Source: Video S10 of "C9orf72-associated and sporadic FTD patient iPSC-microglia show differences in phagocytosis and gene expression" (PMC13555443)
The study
The authors make microglia from induced pluripotent stem cells (iMG) of healthy donors, behavioural variant frontotemporal dementia (bvFTD) patients carrying the C9orf72 repeat expansion, and sporadic bvFTD patients without it, and compare the cells' pathology, function and gene expression.

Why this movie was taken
It is one of 16 phagocytosis assay movies, one per line with or without 24 h prior serum starvation. If S10, it shows sporadic line Ftd_2 after starvation; S11 and S12 are sporadic line Ftd_4, without and with starvation. Cells are in serum-free medium with zymosan-coupled pH-sensitive (pHrodo) particles, 62.5 µg/ml. Single panel: brightfield (grey) with the particles' red fluorescence overlaid (orange-red), which reports particles in acidic surroundings. IncuCyte, 20x objective, one image every 30 min; printed clock 0 to 7 h. Field 0.53 x 0.40 mm; scale bar 200 µm.

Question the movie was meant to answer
Do these cells take up the particles, over what time course, and does the cells' appearance change meanwhile?

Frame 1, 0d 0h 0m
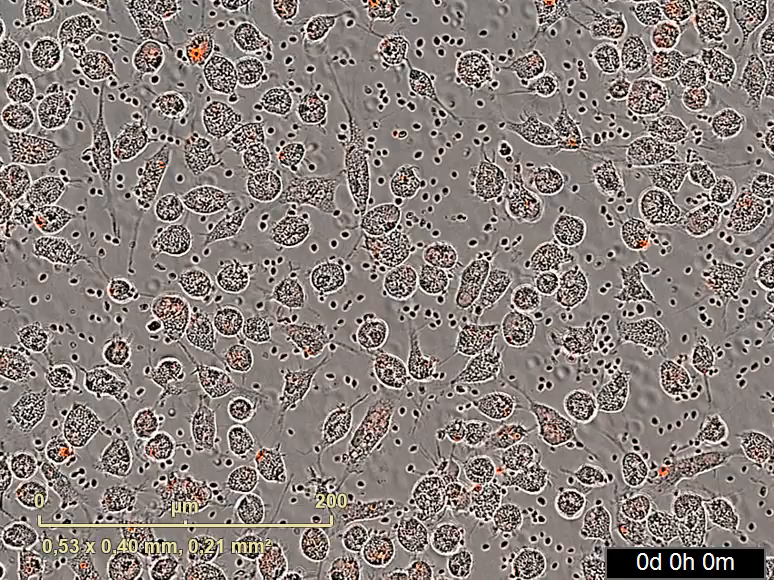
The cells are human microglia made from a patient's stem cells, caught near the start of a phagocytic meal. The food is zymosan, fragments of yeast cell wall. In macrophages and microglia generally, receptors such as Dectin-1 and TLR2 recognise its β-glucan-rich surface, actin pushes membrane around the particle, and the sealed phagosome fuses with endosomes and lysosomes while proton pumps acidify it. pHrodo brightens as pH falls, so the assay reports delivery into an acidic compartment rather than mere binding, and a dark particle may be free, attached or newly engulfed.

At time zero most of the meal is uneaten: dark, oval particles of a few micrometres lie between the cells without pHrodo signal, as expected at neutral pH. Some line cell margins, so contact has begun, though settling alone could put them there. The microglia are crowded and granular; many are rounded, others spindle-shaped or bearing thin processes, so the population is mixed in shape before much uptake. A few cells hold bright pHrodo spots and others faint speckles. These probably mark particles acidified before the first image, but autofluorescent lysosomal material could contribute to the faint signal. Whether the cells were serum-starved cannot be judged from their appearance.

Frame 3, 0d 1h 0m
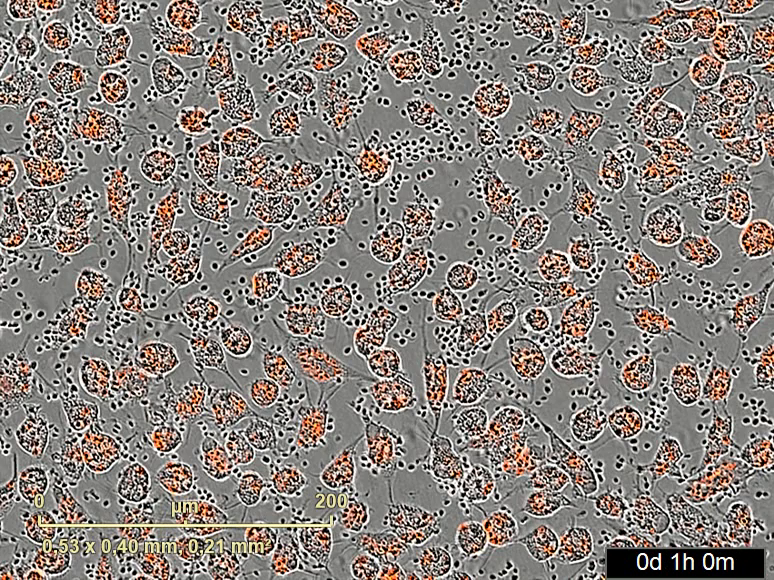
The microglia have begun eating in earnest: within the first 30 minutes, most go from little signal to distinct pHrodo puncta, and by 1 h the puncta are spread through more of the cell body. Particles outside stay dark, so the brightening reflects an acidic compartment inside the cells. Reaching this within half an hour implies that binding, engulfment and proton pumping by the V-ATPase follow each other quickly, as in other macrophages. Many cells also look coarser, with dark grains among the bright ones, probably particles not yet acidified or still on the surface.

Loading is uneven, perhaps reflecting local supply or differences in receptors or acidification. Free particles have become more numerous despite the feeding, most likely because zymosan is still settling, so food is not limiting. Rounded and spindle-shaped cells both carry signal, and the mixture of shapes persists, so early uptake requires no obvious population-wide shape change.

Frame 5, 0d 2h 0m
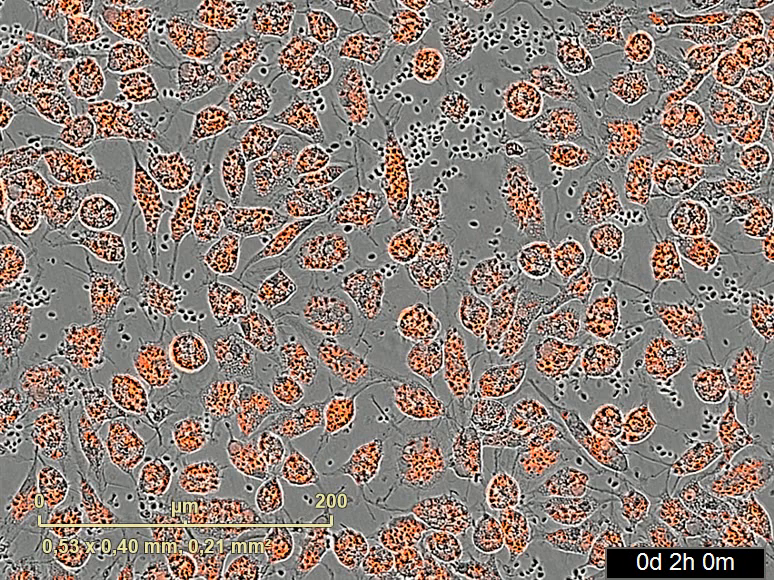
The microglia have now swept up most of the food in reach: free particles between them fall sharply, with the steepest visible loss in the first half hour, while cell bodies fill with dense grains and pHrodo signal spreads through nearly all of them. This matching rise inside the cells argues for engulfment rather than drift. Supply now appears to have overtaken settling, so food is becoming locally limiting, unlike at 1 h.

The cleared ground extends well beyond cell margins, so the cells probably crawl or gather particles with their processes. Patches survive mainly in wider gaps; beside the largest, a loaded cell has stretched from a compact shape into a spindle, perhaps while foraging. Several other cells also look flatter or more angular, though rounded ones remain.

pHrodo should keep rising after capture slows, as phagosomes already inside continue to acidify. Some flat, granular cells remain weakly labelled, so loading or acidification still differs between cells.

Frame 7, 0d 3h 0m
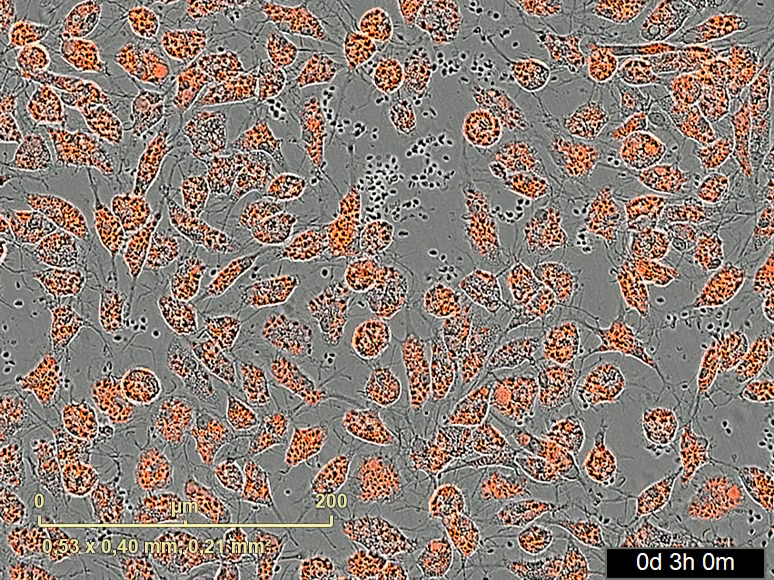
The microglia are now mopping up the scarce remaining food while processing a meal already inside them. Free particles decline further, especially in small gaps, but the largest patch persists beside loaded cells, so clearance is uneven. Next to one clearing gap, a rounded cell keeps a few dark particles along its margin as the nearby group disappears, which supports local capture over random drift. pHrodo rises only modestly across already labelled cells, as expected if ongoing acidification outlasts much of the capture.

Thin, often branched processes now stand out across cleared ground, and some cells become angular or teardrop-shaped. These actin-rich extensions probably probe for particles. The spindle beside the largest patch shortens and broadens within 30 minutes, so its stretching was reversible, not a lasting change of state.

A few cells contain large, smooth, pHrodo-bright bodies, one of which brightens from a paler area by 2 h 30 min. They may be fused phagolysosomes, although overlapping out-of-focus signal is possible.

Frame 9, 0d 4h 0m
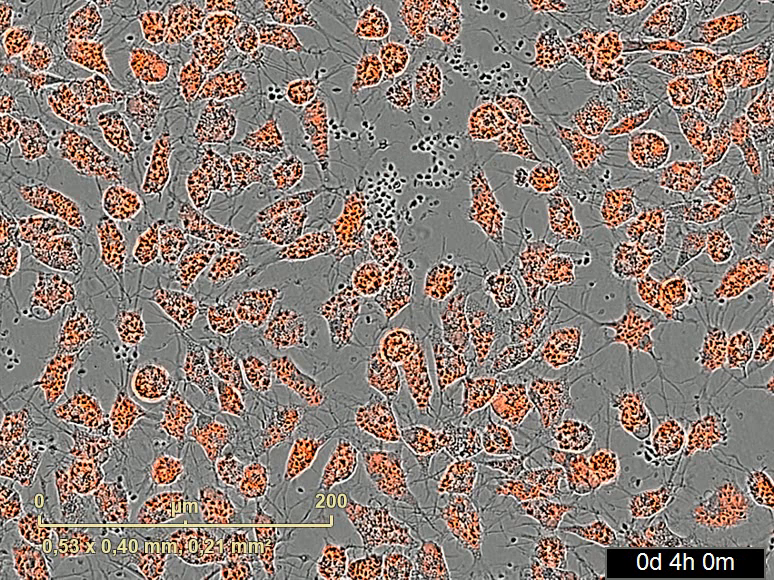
The microglia have shifted from mass uptake to gathering and finishing leftovers. Scattered particles disappear from several gaps, while others become tight clumps against cells. In one gap, a rounded cell moves beside a neighbour by 3 h 30 min, and a dark clump now sits at its edge, still there at 4 h. This supports active gathering, probably by processes pulling particles in or by migrating cells sweeping them up. The clump stays dark, so collection can run ahead of engulfment and acidification.

Fine processes bridge much of the cleared ground. One angular cell pulls in a long extension and becomes star-shaped within the hour, showing rapid remodelling of its cytoskeleton despite a heavy load. The spindle beside the largest patch lengthens and shortens again, yet the patch persists, so contact alone does not ensure rapid clearance.

pHrodo changes little overall, probably because few new particles arrive and most phagosomes are already acidic. The smooth body that brightened by 2 h 30 min, roughly 13 µm across, stays bright in the same cell as that cell moves. Such persistence makes chance out-of-focus overlap less likely and favours a large acidic vacuole, perhaps made by phagosomes fusing, although no membrane marker confirms this.

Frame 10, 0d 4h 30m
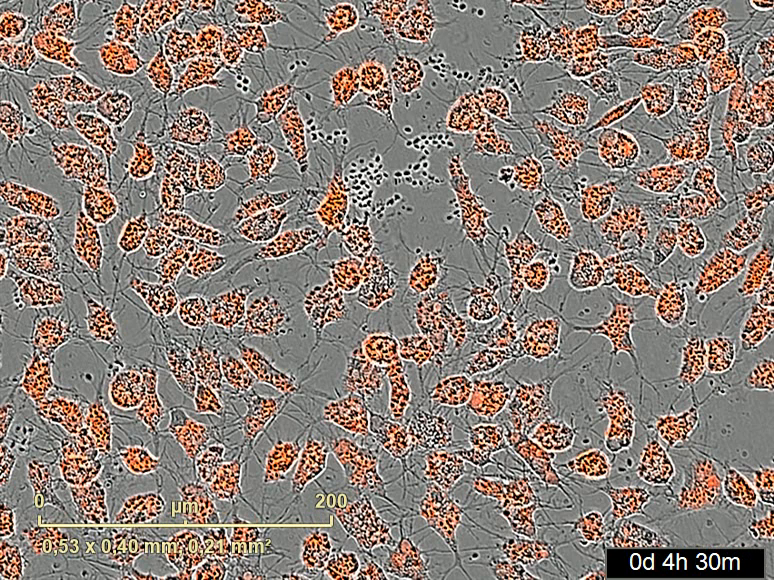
The microglia keep collecting leftovers, and some gathered clumps now go. The tight clump held against a rounded cell at 4 h has almost vanished within 30 minutes, most likely engulfed, although it could lie beneath the cells. In another gap, a looser dark group, which at 4 h lay beneath a compact cell and just short of a larger rounded one, shrinks, and what remains is well away from the first and against the second. Most neighbouring cells keep their relative positions, so whole-field drift does not explain this. The rounded cell has probably reeled the particles in with fine actin-based processes, though passive displacement is possible. This remnant is still dark, so it is captured at most, not yet acidified.

The largest patch persists despite loaded cells on its edges, and its outlying particles now sit in tighter strings, perhaps gathered by thin processes. Slow removal could reflect limited reach or phagocytic capacity nearing saturation; the frames cannot separate these.

Cell shape stays dynamic: one lobed, tapering cell rounds up while keeping a branched process, whereas the star-shaped cell stays angular. Heavy loading has therefore not imposed one common shape, and pHrodo hardly changes.

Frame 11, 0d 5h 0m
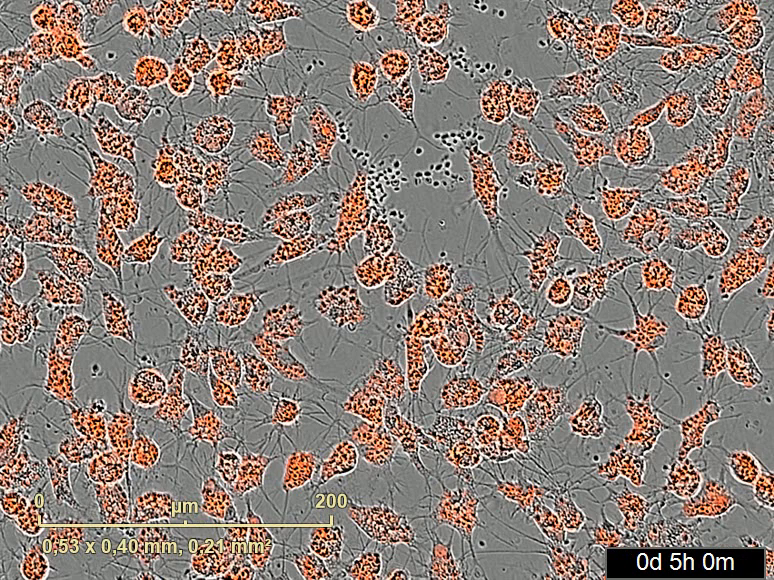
The microglia are finally working into the last large reserve of food. After holding steady from 2 h 30 min, the patch and its strings lose roughly a third of their visible particles in this half hour. The patch thins along the side facing its loaded spindle, which has lengthened from a compact, tapered body to lie against the particles. A smaller group beside another cell nearby shrinks, and elsewhere a loose group of about ten vanishes from between cells. This weakens the idea that phagocytic capacity was nearing saturation and favours limited reach, though gathering, displacement or concealment could account for part of the loss. The clump reeled in by 4 h 30 min dwindles to a few dark grains, while others still sit dark against cells, so capture still runs ahead of acidification. pHrodo barely changes overall.

Motility continues under this load, and loaded cells begin to bunch into small heaps. Judged against neighbours, because the whole field shifts, one compact cell moves its body toward a rounded neighbour and keeps a long, granule-filled tail, while the oblong cell it had touched rounds up. The star-shaped cell rearranges its long processes. Such reversible changes probably reflect actin remodelling during foraging rather than a lasting change of state.

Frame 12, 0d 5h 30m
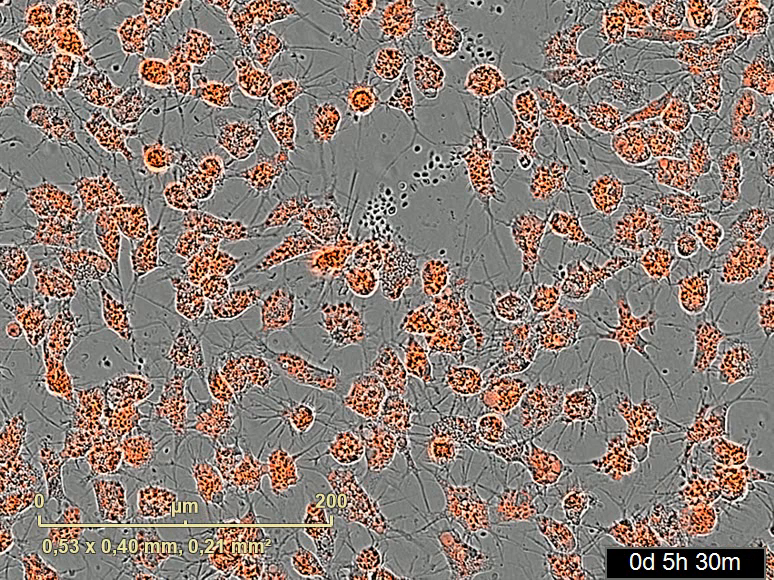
The microglia now shift the last reserve of food about as well as eating at its edge. The spindle beside the largest patch collapses into a short, intensely pHrodo-bright body against the neighbouring cluster, leaving fine, straight strands along its former course, and the main patch ends up roughly 20 µm closer to that cluster. Contraction of actin and myosin probably pulled the cell back, with attached particles dragged along; passive displacement is possible. This makes gathering a likelier contributor to the thinning seen at 5 h.

The strings at the patch's outer ends also largely disappear. The cell bordering one becomes compact as its particles vanish, consistent with engulfment, though most remaining free particles stay dark.

pHrodo changes little overall. The collapsed spindle's brightness probably reflects packing of its load into a thicker, partly out-of-focus body rather than sudden acidification. A few other cells also round up, while the star-shaped cell sharpens its arms, so shapes remain mixed.

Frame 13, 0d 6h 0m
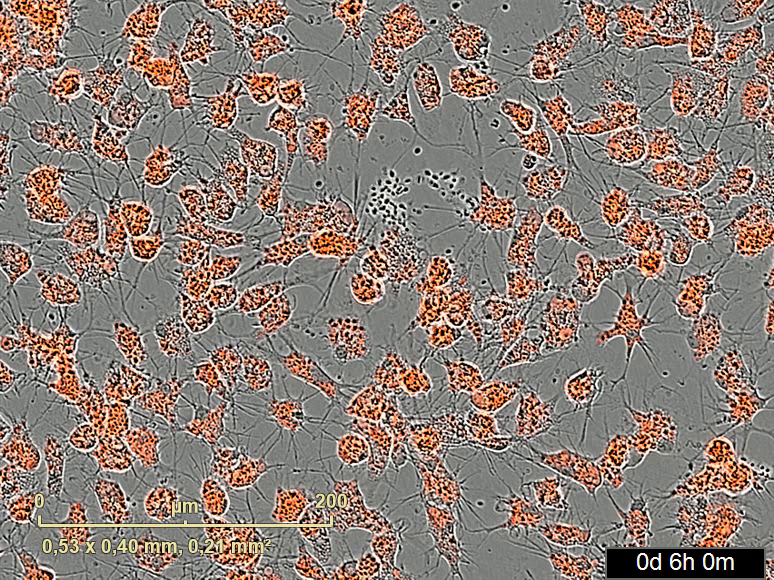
The microglia are rearranging the last reserve of food more than eating it. The main patch shifts roughly 10 µm back from the cluster below it and packs closer to the remaining string, with little obvious loss, so being moved toward the cluster did not lead to prompt engulfment.

On the far side, the elongated cell bordering the string draws into a compact, angular body and slides along its own axis, leaving a thin strand behind. The string now bends toward it, so its processes probably tug the particles, although passive displacement remains possible.

Clearance continues elsewhere: between two cells near the upper edge, most of a loose group disappears as their bodies shift around it, through engulfment or concealment beneath them.

pHrodo shows little overall change. The collapsed spindle is now a sharp-edged, still bright oval, fitting a concentrated load. Other cells round up or stretch toward neighbours, and the star-shaped cell persists, so heavily loaded cells remain motile and mixed in shape.

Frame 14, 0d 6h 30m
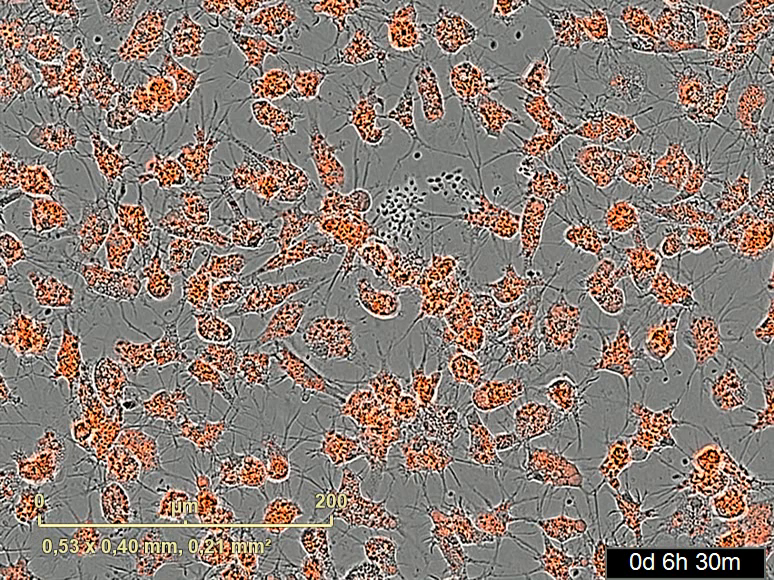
The microglia are mostly repositioning around a meal already inside them, with only small gains in clearance. Beside one granular cell, a short trail of free particles disappears as the cell shifts onto that ground; coarse dark grains over its body also become less distinct. Engulfment is likely, but particles could simply lie beneath the cell.

The largest patch again shows little obvious loss and stays dark. The bright collapsed spindle loses its sharp oval outline and joins a compact group, while its broad neighbour draws in, leaving a pale, smooth, rounded body at its edge, possibly a bleb or a weakly loaded cell. Even this crowding next to the food brings no prompt uptake.

Cell shape remains reversible: the star-shaped cell apparently retracts its long arms into a smaller angular body, while several cells near the compact group stretch from ovals into spindles, probably through actin remodelling. pHrodo changes little overall, consistent with mostly acidified phagosomes and few new captures.

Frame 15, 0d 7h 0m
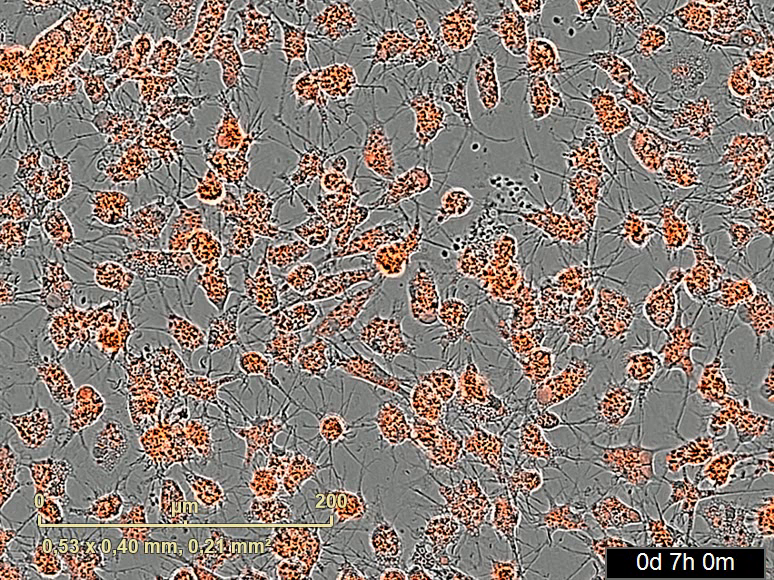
The microglia are redistributing their last reserve of food again, without clearly eating it. After allowing for a shift of the whole field, the largest patch has moved about 25-30 µm onto the near edge of the loaded cluster, while the neighbouring string stays roughly in place. A rounded, pHrodo-bright cell now sits where the patch had been, and the chain of cells linking the compact group to the cluster has opened into a gap. That cell probably crawled from the chain and pushed the particles, or the cluster's processes pulled them. They remain dark and partly overlie the cluster, so engulfment is unproven.

The crowding at 6h 30m was therefore temporary. A lobed cell becomes teardrop-shaped, and others stay angular. The smooth body that filled with signal by 2 h 30 min is still in its cell, but has faded to a little over half its early brightness, perhaps because a large vacuole has lost or degraded dye or become less acidic.

pHrodo stays near its plateau. The labelled area dips by less than a tenth, but a similar dip at 4 h 30 min also came with a shift of the field and then reversed, so focus is the likelier cause. Most capture came within about 2 h, and loaded cells remain motile and mixed in shape at 7 h.

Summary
Human microglia bind zymosan, engulf it with actin-driven membrane and deliver it to acidic phagosomes, where pHrodo brightens; these steps are known from other work. At 0 h, the particles lie dark between mostly rounded cells, few of which carry signal. Distinct pHrodo puncta appear within 30 min while more particles settle, and spread through most cells by 2 h as free particles fall sharply, fastest between 1 h and 1 h 30 min. The labelled share of the field rises from about 1% at 0 h to 7% at 30 min, 22% at 2 h and 25% at 3 h, then stays nearly flat, probably because little accessible food remains and most phagosomes are already acidic.

Fine processes spread over the cleared ground as it opens, and are widespread by 3 h. From then on, cells gather leftovers into dark clumps, several of which shrink or vanish by 5 h. The largest reserve holds steady until 4 h 30 min, loses roughly a third of its particles by 5 h and is displaced repeatedly from 5 h 30 min to 7 h, when its remnant overlies a loaded cluster, still dark. Individual shapes stay mixed and reversible, but the population shifts from smooth, rounded cells to more angular, bristly ones, with modest bunching from about 5 h, although some rounded cells remain.

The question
This movie answers the question clearly for uptake, its time course and the presence of a shape change, but not for the cause of that change. Uptake shows in the 0 to 2 h frames as free particles fall and intracellular pHrodo rises; by 3 h, most change is complete, with only slow clearance to 7 h. pHrodo times acidification, so it lags engulfment, and labelled area in an overlaid movie gives timing, not amount eaten. More processes and angular bodies appear mainly between 1 h 30 min and 3 h, overlapping the later part of uptake. Two other movies of the same assay show the same order: particles settle, cells fill, processes spread, and bunching follows, more strongly in one of them. Without a particle-free control, feeding cannot be separated from serum-free culture or time. One movie cannot reveal effects of disease or starvation.

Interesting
1. Microglia may gather particles before engulfing them. Dark clumps tighten against cells from 4 h, some then vanish, and the largest patch moves with its neighbours, suggesting process-driven hauling. In other work, macrophage filopodia hold bacteria before a lamellipodium lifts them (PMC3791455), and microglial filopodia and lamellipodia retract with myelin debris (PMC6427835). Confidence is moderate, since passive displacement remains possible. Imaging membrane and actin every few seconds, with and without Arp2/3 or myosin II inhibitors, would test it.

2. Processes spread while the last easy food is being cleared, then persist, and bunching starts later. This could be phagocytosis-triggered activation, a search for scarce food or a response to serum-free medium. I am confident of the order for processes, less so for the modest bunching, and not of the cause. Particle-free, inert-bead and replenished-zymosan controls would separate these. At 7 h, one very bright body about 60 µm long lies mostly in ground that the final field shift brought into view, so its history is unknown; membrane and nuclear labels would tell a packed cluster from a fused cell.

3. A few granular cells remain weakly labelled at 7 h among heavily loaded neighbours. They may capture less, acidify poorly or be unhealthy; confidence is low. Separately, one loaded cell holds a smooth body about 13 µm across that is pale at 2 h, bright at 2 h 30 min and slowly fades to 7 h, perhaps a giant fused phagolysosome. A pH-insensitive second dye on zymosan, LysoTracker, a membrane label and a viability dye would distinguish these.

